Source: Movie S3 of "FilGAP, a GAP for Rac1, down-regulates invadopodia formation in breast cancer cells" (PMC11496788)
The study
The authors ask what FilGAP (ARHGAP24), a GTPase-activating protein for Rac1, does in invadopodia, the actin-rich protrusions with which tumour cells degrade extracellular matrix. They deplete or overexpress it in cultured breast cancer cells on gelatin.

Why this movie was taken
It is one of the siRNA movies in a time-lapse comparison of control and FilGAP-depleted cells. The cells are MTLn3 rat mammary adenocarcinoma cells treated with FilGAP siRNA KD#3 (against rat FilGAP) and expressing mCherry-cortactin, shown in greyscale. Cortactin is a core component of invadopodia, and the authors use cortactin dots to identify them. Cells were plated on gelatin, serum-starved for 3 hours, given EGF (50 ng/ml) and imaged immediately afterwards at 37°C with a 100× objective. Single panel; one image every 2 min for 1 hour (31 frames; the printed clock, 00:00 to 01:00, reads as hours:minutes). Scale bar 10 µm.

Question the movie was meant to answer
Does the distribution of mCherry-cortactin change after EGF in a FilGAP-depleted cell, and if so when and where?

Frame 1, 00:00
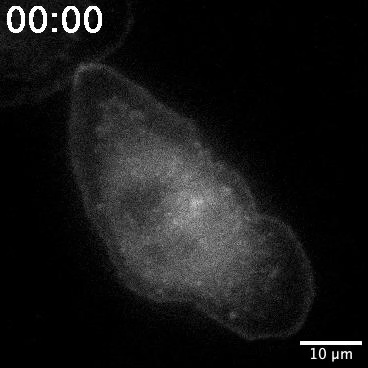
This MTLn3 carcinoma cell has been starved of serum and has only just received EGF, so its cortactin is probably close to its resting distribution. Cortactin binds Arp2/3 complex and branched actin. In earlier work EGF receptor signalling recruited it both to the lamellipodial edge, where Rac1 drives Arp2/3-based protrusion, and, within seconds to minutes, to ventral invadopodium precursors built with N-WASP and cofilin [PMC5099927]. Some precursors mature and deliver proteases to the matrix. FilGAP normally restrains Rac and suppresses lamellipodia [PMC10904226], but what its loss should do to invadopodia is open. Trio-Rac1-PAK1 signalling promotes their disassembly [PMC5388532], so extra Rac1 activity could shorten the life of the dots; in other breast cancer cells Rac1 is needed to form invadopodia [PMC10920093], so it could equally increase them. The movie shows where cortactin goes under that condition.

For now most mCherry-cortactin is spread through the cytoplasm, strongest in the probably thicker cell centre beside a dimmer area that is probably the nucleus. A thin cortical line follows the margin, slightly stronger at the tapered end touching a neighbour, and no broad lamellipodial band is present. The cell has a few faint puncta, including one near the rounded end, but cortactin alone cannot separate invadopodium precursors from endosomal actin. No array of distinct dots is visible, though soft focus could hide small ones.

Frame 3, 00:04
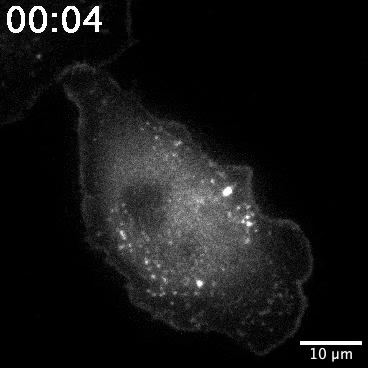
Within two minutes of EGF, cortactin is redistributed: the FilGAP-depleted cell gains many small puncta over most of its area, tapered end included. By 00:04 most puncta at that end are gone, while fewer, brighter ones gather along both flanks of the cell body. The first wave is therefore partly transient. EGFR signalling probably triggers local N-WASP-Arp2/3 actin assembly that recruits cortactin, so these may be invadopodium precursors, though endocytic actin patches would appear as quickly. The neighbouring cell also first shows puncta at 00:02, which fits a shared response to EGF but also the sharper focus after 00:00, so the onset may be exaggerated. One body over 1 µm across, near the flank, persists from 00:02 to 00:04; it could be a dot cluster or an actin-coated vesicle. On the lower flank, a weaker dot brightens more than twofold in the same two minutes and becomes a second body about 1 µm across.

Meanwhile the margin becomes lobed and advances by about 2 µm along the lower flank, with a small new lamella on the opposite side, as the tapered end narrows. This fits Rac1-driven protrusion, with cortactin along the edge. FilGAP depletion clearly has not blocked initial dot formation; whether the dots last remains open.

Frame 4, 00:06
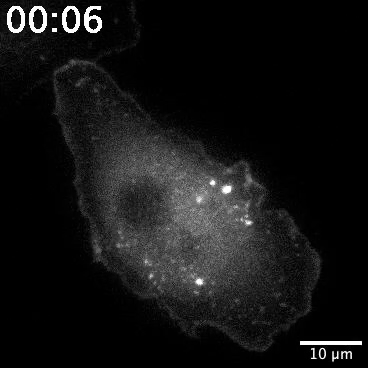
Many of the cortactin dots assembled in the first minutes are already disassembling: the cell has lost nearly all those along the flank toward the tapered end, and the opposite row and the flank cluster are thinning, with roughly a third fewer puncta overall than at 00:02. Two bright bodies, one on each flank, hold position, a smaller dot near the larger one brightens, and another appears deeper in the cell. Cortactin is therefore being retained at a few sites while most turn over within minutes. This speed is no sign of excess Rac1 activity by itself: in the study's mock control cell, small puncta also scatter and fade over the first 10–15 minutes. Precursors and endocytic actin patches could both behave this way, and a slight focus shift may exaggerate the loss.

The margin keeps remodelling. The small flank lamella crumples into cortactin-rich folds, probably a ruffle, and the rounded end advances by 1–2 µm. The tapered end re-widens by about 3 µm on one side, so its earlier narrowing was temporary there, while its opposite flank goes on withdrawing. Parts of the lower flank withdraw, leaving a notch, so protrusion there was short-lived.

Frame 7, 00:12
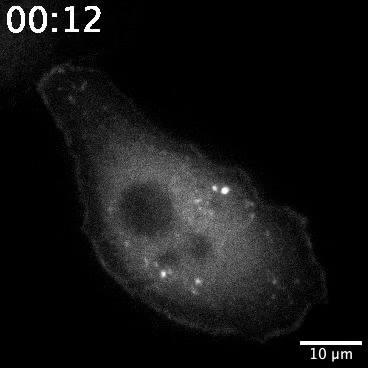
The FilGAP-depleted cell now keeps its brightest cortactin at only a few sites while the early wave of dots goes on thinning, to about half its number at 00:06. The flank cluster dwindles, whereas the >1 µm body near the former ruffle, present since 00:02, barely moves or dims; its smaller partner fluctuates and drifts about 1 µm closer. The opposite bright dot stays in place but weakens, and a new one brightens about 5 µm from it by 00:12, so local assembly continues. Ten-minute persistence suits a stable invadopodium better than a brief endocytic patch, but actin-coated vesicles remain possible.

The margin calms: the ruffle unfolds and thins, the flank notch fills by 00:10, and the tapered tip extends 2–3 µm toward one side. Probably protrusion is becoming less patchy; no strong cortactin band forms at the edge.

Two round, cortactin-poor areas emerge near the nucleus, perhaps macropinosomes or other vacuoles. Because the nucleus also sharpens, a higher focal plane could reveal them and hide ventral dots.

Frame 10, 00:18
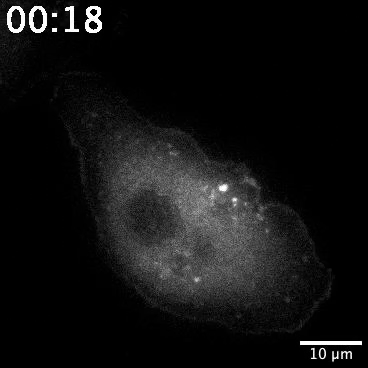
The cell is now turning over cortactin assemblies a few micrometres apart on very different clocks. By 00:14 the lower-flank dot that was new at 00:12 has grown into an irregular cluster about 2 µm wide. It is still bright at 00:16 and breaks into faint remnants by 00:18, while the older dot about 5 µm away, present since 00:04, survives its dimmest point at 00:14 and brightens again, so focus alone cannot explain the cluster's loss. Excess Rac1 activity could drive such rapid disassembly, but this movie cannot test that alone. The large body opposite persists at about 16 minutes, while its small partner vanishes by 00:16 without closing the gap, which argues against fusion. New dots form between it and the flank margin from 00:16, where the edge folds again by 00:18, probably through renewed ruffling.

The tapered end retracts 2–3 µm and the lower flank 1–1.5 µm as the opposite flank bulges outward, and the nucleus shifts about 1.5 µm toward the rounded end. The large body barely moves meanwhile, which favours anchorage at the matrix, as in an invadopodium, over a free vesicle, without proving it.

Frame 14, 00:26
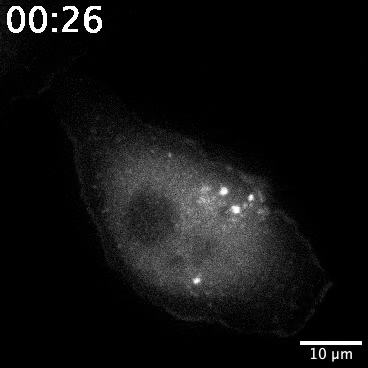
The FilGAP-depleted cell is now rebuilding cortactin at a few fixed sites rather than spreading new dots across its underside. On the lower flank, the dot that outlived the cluster brightens from 00:22 and stays within about 0.5 µm; it lies less than 1 µm from where it first became bright at 00:04, suggesting an anchored Arp2/3-actin core that exchanges or regains cortactin. The large body opposite, now about 24 minutes old if it is one structure, shifts by up to about 1 µm and is weaker from 00:20, dimmest at 00:24, then recovers by 00:26. The lower dot is bright at 00:24, so focus alone cannot explain that dip. On the flank toward the tapered end, another dot flares at 00:20 and is lost again by 00:22.

New assembly is fastest beside the flank ruffle: a dot seen at 00:24 grows within two minutes into a second body over 1 µm wide, and another stays bright nearer the edge. The margin there smooths, bulges at 00:24, then folds again. Local EGFR and Rac1 signalling could feed both structures, but macropinosomes leaving the ruffle remain an alternative to invadopodia. Cortactin strengthens at the rounded end's edge at 00:20 and again at 00:24, fading in between, so no lasting lamellipodial band forms.

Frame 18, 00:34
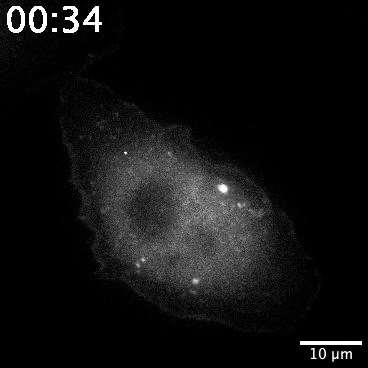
The FilGAP-depleted cell now sustains one large cortactin body while neighbouring assemblies flare and fail. The large body, about 32 minutes old if it is one structure, dims at 00:28–00:30 and then becomes the brightest in the cell by 00:34, wandering by no more than about 1 µm. This suggests cortactin exchange or renewed Arp2/3-actin assembly at an anchored site. The second body shrinks to two dots, re-forms about 1 µm nearer the ruffle at 00:32, either by merging or by growth of one dot, and breaks into faint remnants by 00:34. The lower dot flares into an irregular cloud about 3 µm across at 00:28, becomes compact within two minutes and later dims. On the flank toward the tapered end, the dot that flared at 00:20 flares again at 00:30, at the same place, just as the large body is dim, and is faint by 00:34. Such opposite changes argue against focus alone.

Protrusion is patchy too: the flank toward the tapered end bulges at 00:28 and folds back by 00:30, the rounded end withdraws about 2 µm, and the lower flank beside the nucleus advances about 2.5 µm by 00:34 with a jagged edge, with two new dots nearby. Local bursts of actin assembly probably drive these changes, but Rac1 activity is not measured here.

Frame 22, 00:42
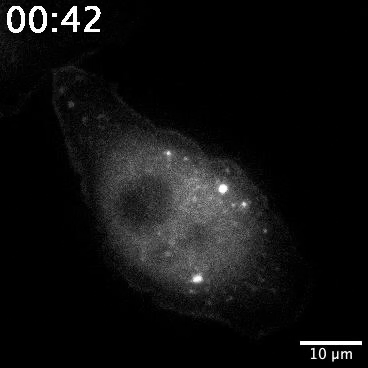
The FilGAP-depleted cell keeps concentrating cortactin at a few established sites and rebuilds those that had nearly failed. The large body, now about 40 minutes old if it is one structure, dims at 00:40 and recovers in place by 00:42. The lower-flank dot instead strengthens over the interval into an elongated body over 1 µm long, about as bright as the large one. Beside the former ruffle, the faint remnants regrow into a bright pair by 00:38, then shrink to a compact dot and a small neighbour. The dot on the flank toward the tapered end, which flared at 00:30, flares for a third time at 00:38 without moving and is still bright as it weakens by 00:42, while the two dots beside the nucleus fade out. Renewed Arp2/3-actin assembly at anchored sites probably explains this, so FilGAP depletion does not make every dot short-lived.

The jagged lower flank withdraws by about 1–2.5 µm and the tapered tip extends about 3 µm, narrowing the cell. Small puncta at both ends by 00:42 may be new assembly, or ventral dots entering focus.

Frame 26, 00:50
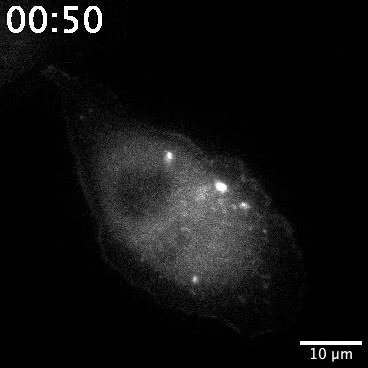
The FilGAP-depleted cell keeps one long-lived cortactin body while an apparently failing site flares again. The large body, about 48 minutes old if it is one structure, stays within about 1 µm and, after the lower-flank body matches it at 00:44, is clearly the largest in the cell. The flank dot toward the tapered end fades almost completely by 00:46, then regains cortactin between 00:48 and 00:50, over 1 µm long and within 0.5 µm of its flares at 00:20, 00:30 and 00:38. Return to one spot every 8–12 minutes suggests a lasting site that reloads with branched actin. The lower-flank body elongates and reorients, then shrinks from 00:46 to a compact dot. Cortactin beside the ruffle blurs into a streak before becoming compact again.

A changed focal plane at 00:50, suggested by the blurred nucleus, could exaggerate the reappearances, but not the simultaneous lower-flank loss. Locally renewed Arp2/3-actin assembly is therefore probable, though actin-coated vesicles remain possible.

The tapered tip narrows, with cortactin briefly concentrated at the neighbour contact around 00:46–00:48. The ruffling flank looks lobed again by 00:50, without a sustained lamellipodial band.

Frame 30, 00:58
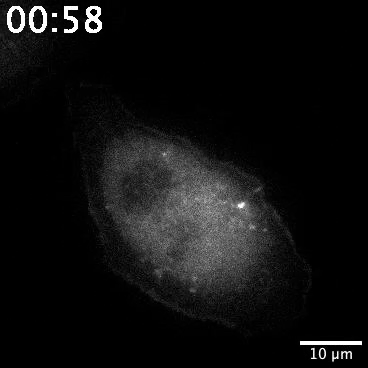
The FilGAP-depleted cell abruptly loses the large cortactin body, one of its two most persistent sites. Followed from 00:02, and about 54 minutes old if it is one structure, this body shrinks from 00:54, stays compact at 00:56 and is gone by 00:58. The other persistent site, the lower-flank dot seen at one place since 00:04, dims steadily and is nearly lost by 00:56. The dot beside the ruffle, about 4 µm from the large body, does the opposite: it fades at 00:52–00:54, brightens to over 1 µm wide by 00:56 and remains. That argues against focus alone, and against fusion, since the gap never visibly closes. The flank dot toward the tapered end is nearly lost by 00:54, so only weak puncta remain at both sites. Slow Arp2/3-actin renewal followed by rapid disassembly would explain this; excess Rac1 activity could promote that collapse, but departure of a vesicle from the focal plane remains possible.

The tapered end appears to let go of its neighbour between 00:54 and 00:56, retracting about 4 µm into a blunt edge, probably through released adhesion and cortical contraction. The rounded end advances by only about 1–2 µm, without a strong cortactin band.

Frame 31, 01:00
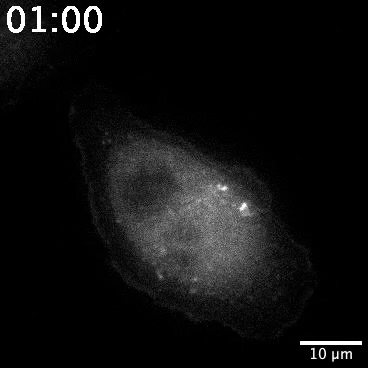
The FilGAP-depleted cell ends the hour reassembling cortactin at a site that seemed lost. A bright pair of dots, together about 1.5 µm long, appears roughly 4 µm from the dot beside the ruffle and within about 1 µm of where the large body lay at 00:56, so this is probably the same site, and the earlier loss looks more like an interruption than a final collapse. Renewed Arp2/3-actin assembly on a remaining scaffold could explain it, as could a vesicle or protrusion re-entering focus. The dot beside the ruffle stays bright and gains a dimmer extension, while two small neighbours and the punctum toward the tapered end disappear; the lower-flank puncta remain weak.

The rounded end advances by about 1–2 µm and becomes lobed, without a strong cortactin band. In this cell, then, EGF was followed by a brief early wave of dots and then by a few recurring cortactin sites. Cortactin alone shows neither Rac1 activity nor matrix degradation, and the effect of FilGAP loss needs comparison with control cells.

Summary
EGF receptor signalling can drive Arp2/3-based actin assembly both at the cell edge, under Rac1, and in ventral invadopodium precursors; cortactin binds the resulting branched actin. In this FilGAP-depleted cell, cortactin began mostly diffuse, with a thin cortical line and a few faint puncta in a softly focused image (00:00). By 00:02 many small puncta had appeared; their number fell by about a third by 00:06 and by about two thirds by 00:12. Cortactin then concentrated at a few sites on both flanks. The largest body, near the ruffling flank, persisted from 00:02 to 00:56 if it was one structure, disappeared by 00:58 and probably re-formed by 01:00. A dot on the opposite, lower flank held its place from 00:04 to 00:54. Other sites flared and failed within minutes, notably a lower-flank cluster (00:12–00:18) and a dot toward the tapered end that flared at 00:20, 00:30, 00:38–00:42 and 00:50–00:52. The margin protruded and withdrew in patches without a sustained lamellipodial cortactin band, and the tapered end apparently released its neighbour between 00:54 and 00:56. Repeated local actin assembly and disassembly probably explains the dots.

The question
Yes, in this cell cortactin is redistributed, first as widespread puncta by 00:02, then as a few bright flank sites. Comparing 00:00 with 00:12, 00:26 and 00:50 shows the lasting change; by 01:00 two strong sites remain, both near the ruffling flank. The edge gains only local, short-lived cortactin. When and where are clear for the later sites, less so for the first wave, because focus sharpened after 00:00 and there is no unstimulated series. An effect of FilGAP loss is not shown. The mock control cell has a similar wave of puncta, strongest in the first 6 minutes and mostly gone by 00:18, and already shows a ring of puncta at 00:00; it keeps fewer large bright dots afterwards. The GFP control cell, however, holds one large body from 00:00 to about 00:48, while the KD#1 cell keeps almost no bright dots late. These are single cells, and none shows that the dots are invadopodia.

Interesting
1. Cortactin returns to the same places. The lower-flank dot stays within about 1 µm for 50 minutes, and the dot toward the tapered end flares four times, 8–12 minutes apart, within about 0.5 µm. A lasting scaffold may outlive the actin; Tks5 is a candidate for this, though it normally joins about 20 s after the cortactin core forms [PMC5099927], so it would not be expected to mark sites beforehand. Confidence: moderate for recurrence, low for the scaffold. Test: Tks5–cortactin imaging with z-stacks before and after EGF.

2. The large body stays within about 1 µm while the nucleus shifts roughly 4 µm between 00:26 and 00:50. This suggests matrix anchorage over a drifting vesicle. Confidence: moderate. Test: TIRF on fluorescent gelatin with an endosome marker.

3. Durable sites form on both flanks, so lasting dots do not need a ruffle beside them. A cluster of dots does recur at the ruffling flank, where local signalling or macropinosomes could feed it. Because a GFP control cell also keeps a large body, persistence alone may not reflect FilGAP loss. Confidence: moderate for location, low for cause. Test: a Rac1 biosensor, dextran uptake and dot lifetimes across many control, depleted and rescued cells.

